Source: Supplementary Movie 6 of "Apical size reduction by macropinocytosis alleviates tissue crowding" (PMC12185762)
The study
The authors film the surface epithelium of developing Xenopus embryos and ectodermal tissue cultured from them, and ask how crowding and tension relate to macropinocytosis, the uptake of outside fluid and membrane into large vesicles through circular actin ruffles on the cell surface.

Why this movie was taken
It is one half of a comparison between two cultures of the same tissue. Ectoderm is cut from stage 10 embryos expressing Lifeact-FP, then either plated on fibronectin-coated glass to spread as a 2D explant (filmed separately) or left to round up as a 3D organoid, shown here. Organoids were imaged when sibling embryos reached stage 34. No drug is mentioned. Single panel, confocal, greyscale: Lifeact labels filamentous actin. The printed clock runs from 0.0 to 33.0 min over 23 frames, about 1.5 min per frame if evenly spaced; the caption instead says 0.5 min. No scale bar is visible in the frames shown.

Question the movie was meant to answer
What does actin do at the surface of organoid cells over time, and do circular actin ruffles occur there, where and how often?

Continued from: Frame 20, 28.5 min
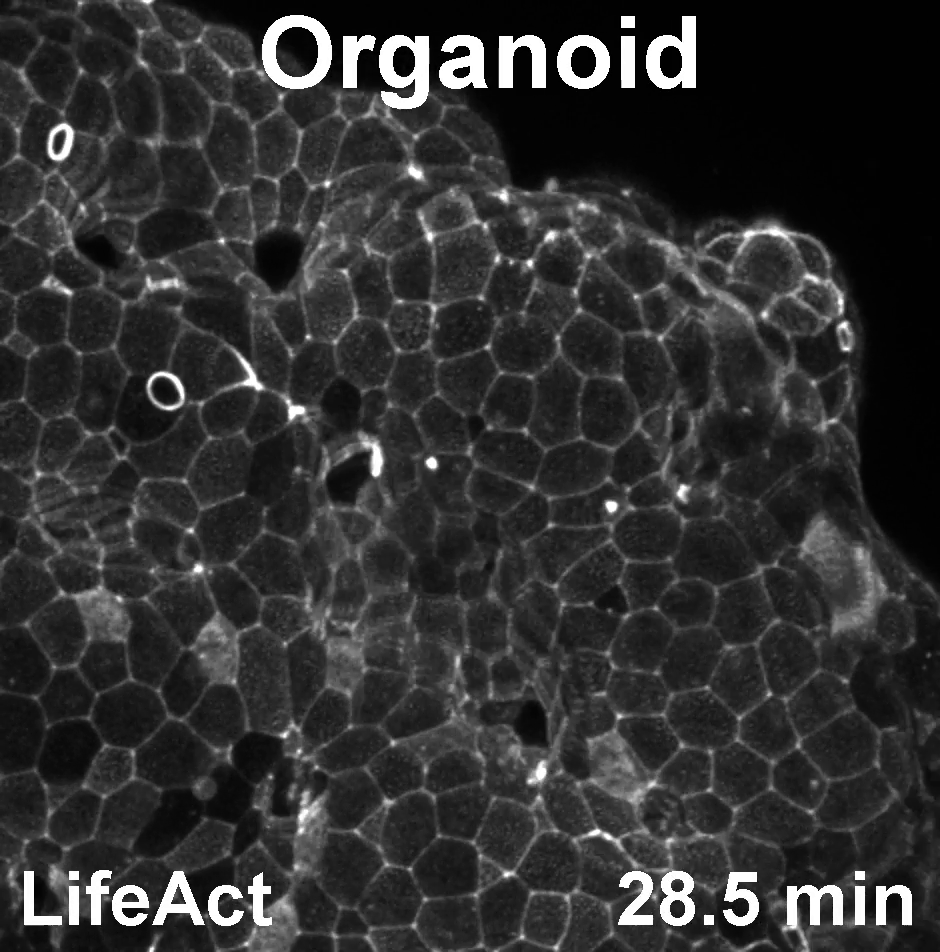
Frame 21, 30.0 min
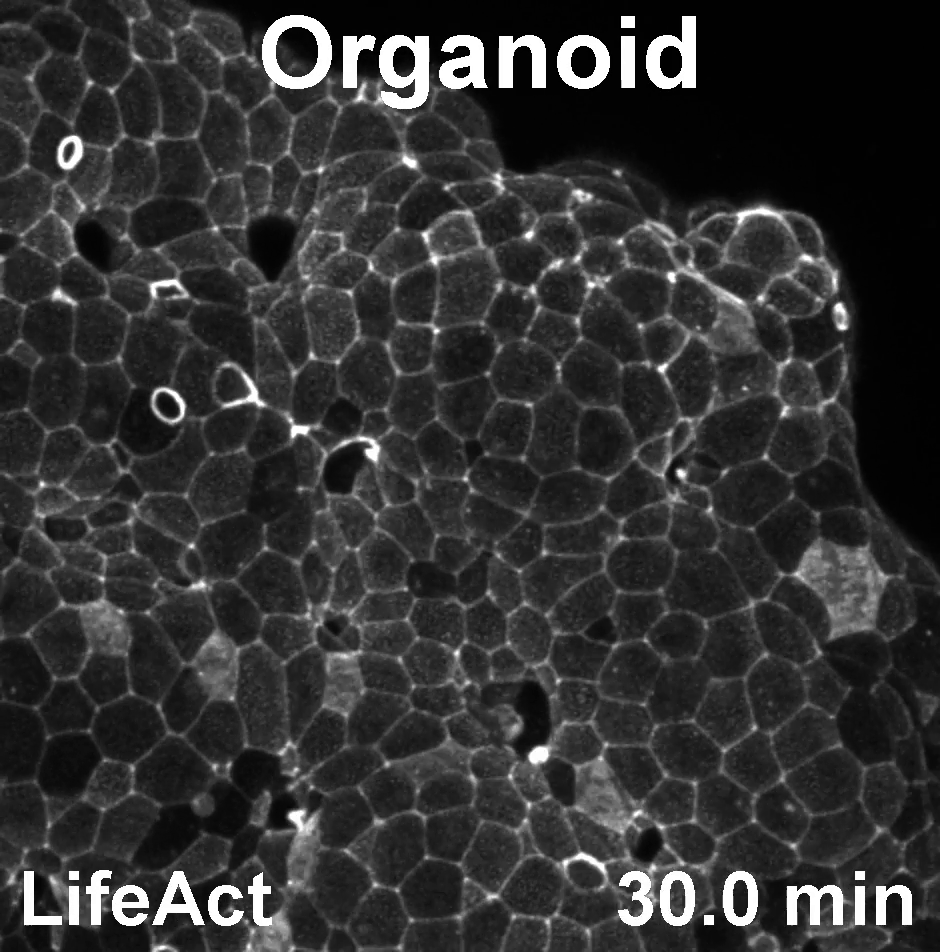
Three more cells have started ruffles, and all three begin at junctions that were already bright at 28.5 min. Beside the mid-left ring, a curved, actin-rich junction has sent out a thin rim that joined into a loop within 1.5 min, still brightest where it meets the junction. Near the lower edge, a brightened cell border has become a ring, thickest on one side, and a compact bar below the upper pits has opened into a small polygonal loop. This again fits branched actin nucleating at one edge and spreading until the rim joins.

The two established rings on the left enclosed only about 10 to 20% less area, without clear thickening, so they are probably still in the slow phase. Both mid-sheet spots have vanished, including the remnant of the traced ruffle, so their actin is disassembled. The cell that made the traced ruffle is still there, but its apical outline encloses about a third less area than before the ruffle began, while two adjoining cells are unchanged. It has lost exposed surface without being extruded, consistent with membrane uptake. The pit's arc has lengthened but remains open.

The distorted flank again shows intact polygonal cells, supporting sample motion at 28.5 min rather than rearrangement.

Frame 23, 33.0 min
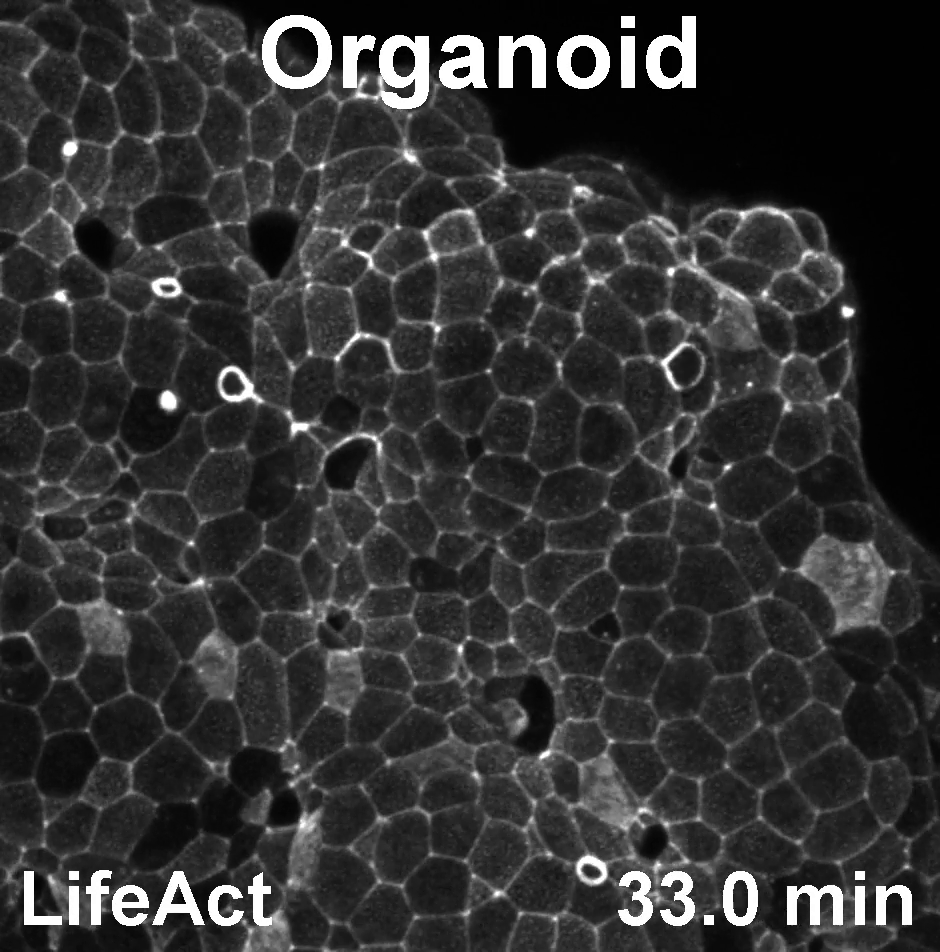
Ruffling continues to the last frame, and the two established rings on the left have ended their slow phase: both narrowed by 31.5 min and are solid spots now. The mid-left one has taken about 9 min since its junction brightened, against about 6 for the mid-sheet ruffle, so cycle length varies between cells. The side-on loop beside the protruding lobe also closed, and the spot at the lower pit has mostly dispersed.

The three rings begun by 30.0 min have rounded and thickened, and the one at the curved junction is still tethered to it. Below the strongly expressing cell near the lobe, a cell raised a bright V along two edges by 31.5 min and a complete ring by 33.0. Another mid-sheet cell has just brightened along several edges, probably the next start. Branched actin thus still appears to arise at junctions and sweep inward.

The pit's arc lost its clump but never closed, fitting a persistent contractile edge. The two left-hand cells have each lost about a fifth of the apical area they had before their ruffles, and the mid-left cell's remaining apical cortex is darker than it was, as if actin had been drawn into the ruffle. Both cells stay in the sheet, consistent with macropinocytosis rather than cell loss, though uptake remains unshown.

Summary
The surface cells of this ectodermal organoid carry out repeated, asynchronous actin ruffle cycles within an epithelium that stays sealed. Lifeact first brightens at one or a few junctions. An arc or thin polygonal rim then extends across the apical surface, joins into a ring and thickens. The ring tightens, often slowly and then abruptly, to a solid spot that usually disperses within a few minutes. One ruffle took about 6 min from first brightening (21.0) to spot (27.0), and another about 9 min.

The rings present at 0.0 min, clustered on one flank, had closed by 6.0. A second, widespread set started between 1.5 and 6.0 and closed by about 12.0, more began at 12.0 to 16.5, closure dominated at 18.0 to 24.0, and initiation resumed by 25.5 to 33.0. Overall activity fell: the area of very bright actin was about 30% lower after 24.0 than in the first 15 min, while junctions stayed equally bright.

Ruffling cells stay in the sheet but lose apical surface. In seven cells measured before and after, the outline enclosed roughly 10 to 40% less area, while adjoining cells held steady or, in one case, grew. That argues against extrusion and fits removal of apical membrane. Branched actin probably builds the rim and closure probably seals a macropinosome, but neither the nucleator nor uptake was labelled here.

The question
Circular actin ruffles do occur on organoid cells: open rings stand at 0.0, 9.0, 15.0 and 33.0 min, and the ring at 28.5 in a left-hand cell is a spot by 33.0. They arise inside individual apical outlines, often from a junction or corner, in cells scattered from mid-sheet to the margin. Each frame holds roughly two to twelve open rings among several hundred cells, so only a few percent of cells ruffle at once; a rate per cell needs full tracking. The companion explant (Supplementary Movie 5) shows no comparable ring in 30 min, so this pair supports more ruffling in the organoid. With one culture of each, it cannot show that crowding is the reason. All durations use the printed clock. The caption's 0.5 min, if it is the frame interval, would shorten them threefold, but an embryo ruffle in Supplementary Movie 4 takes about 7.5 min from first brightening to spot on its own clock, which favours the printed times.

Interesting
Ruffles start asymmetrically at junctions, and some stay tethered there (9.0, 33.0). Junctions might concentrate Rac or PI3K activity, or supply actin; in two cells the rest of the apical cortex dimmed while the ring was bright. I am fairly confident of the pattern, but not of its cause. Imaging PIP3 and Arp2/3 reporters alongside a junction marker, then inhibiting each pathway, would test it.

Closure is often slow, then abrupt, though some rings tighten steadily. In the embryo of Supplementary Movie 4, active myosin II joins the rim and outlasts actin in the closed spot, so a contractile contribution is plausible; Dictyostelium cups, by contrast, close despite myosin II inhibition (PMC7616836). In the embryo of Supplementary Movie 3, dextran spots appear where rings close, so uptake is likely here too. I am moderately confident, given the coarse sampling. Faster organoid imaging with myosin and membrane markers plus fluid dextran, and myosin inhibition, would test both.

Activity shifts between regions: the flank crowded with rings at 0.0 has almost none at 33.0, while some sites appear to ruffle twice. Since ruffling cells end with less apical area, local relief of crowding is one explanation; a refractory period or chance are others, and confidence is low with one organoid. Longer recordings tracking apical area around each ruffle, with imposed stretch or compression, would separate these.

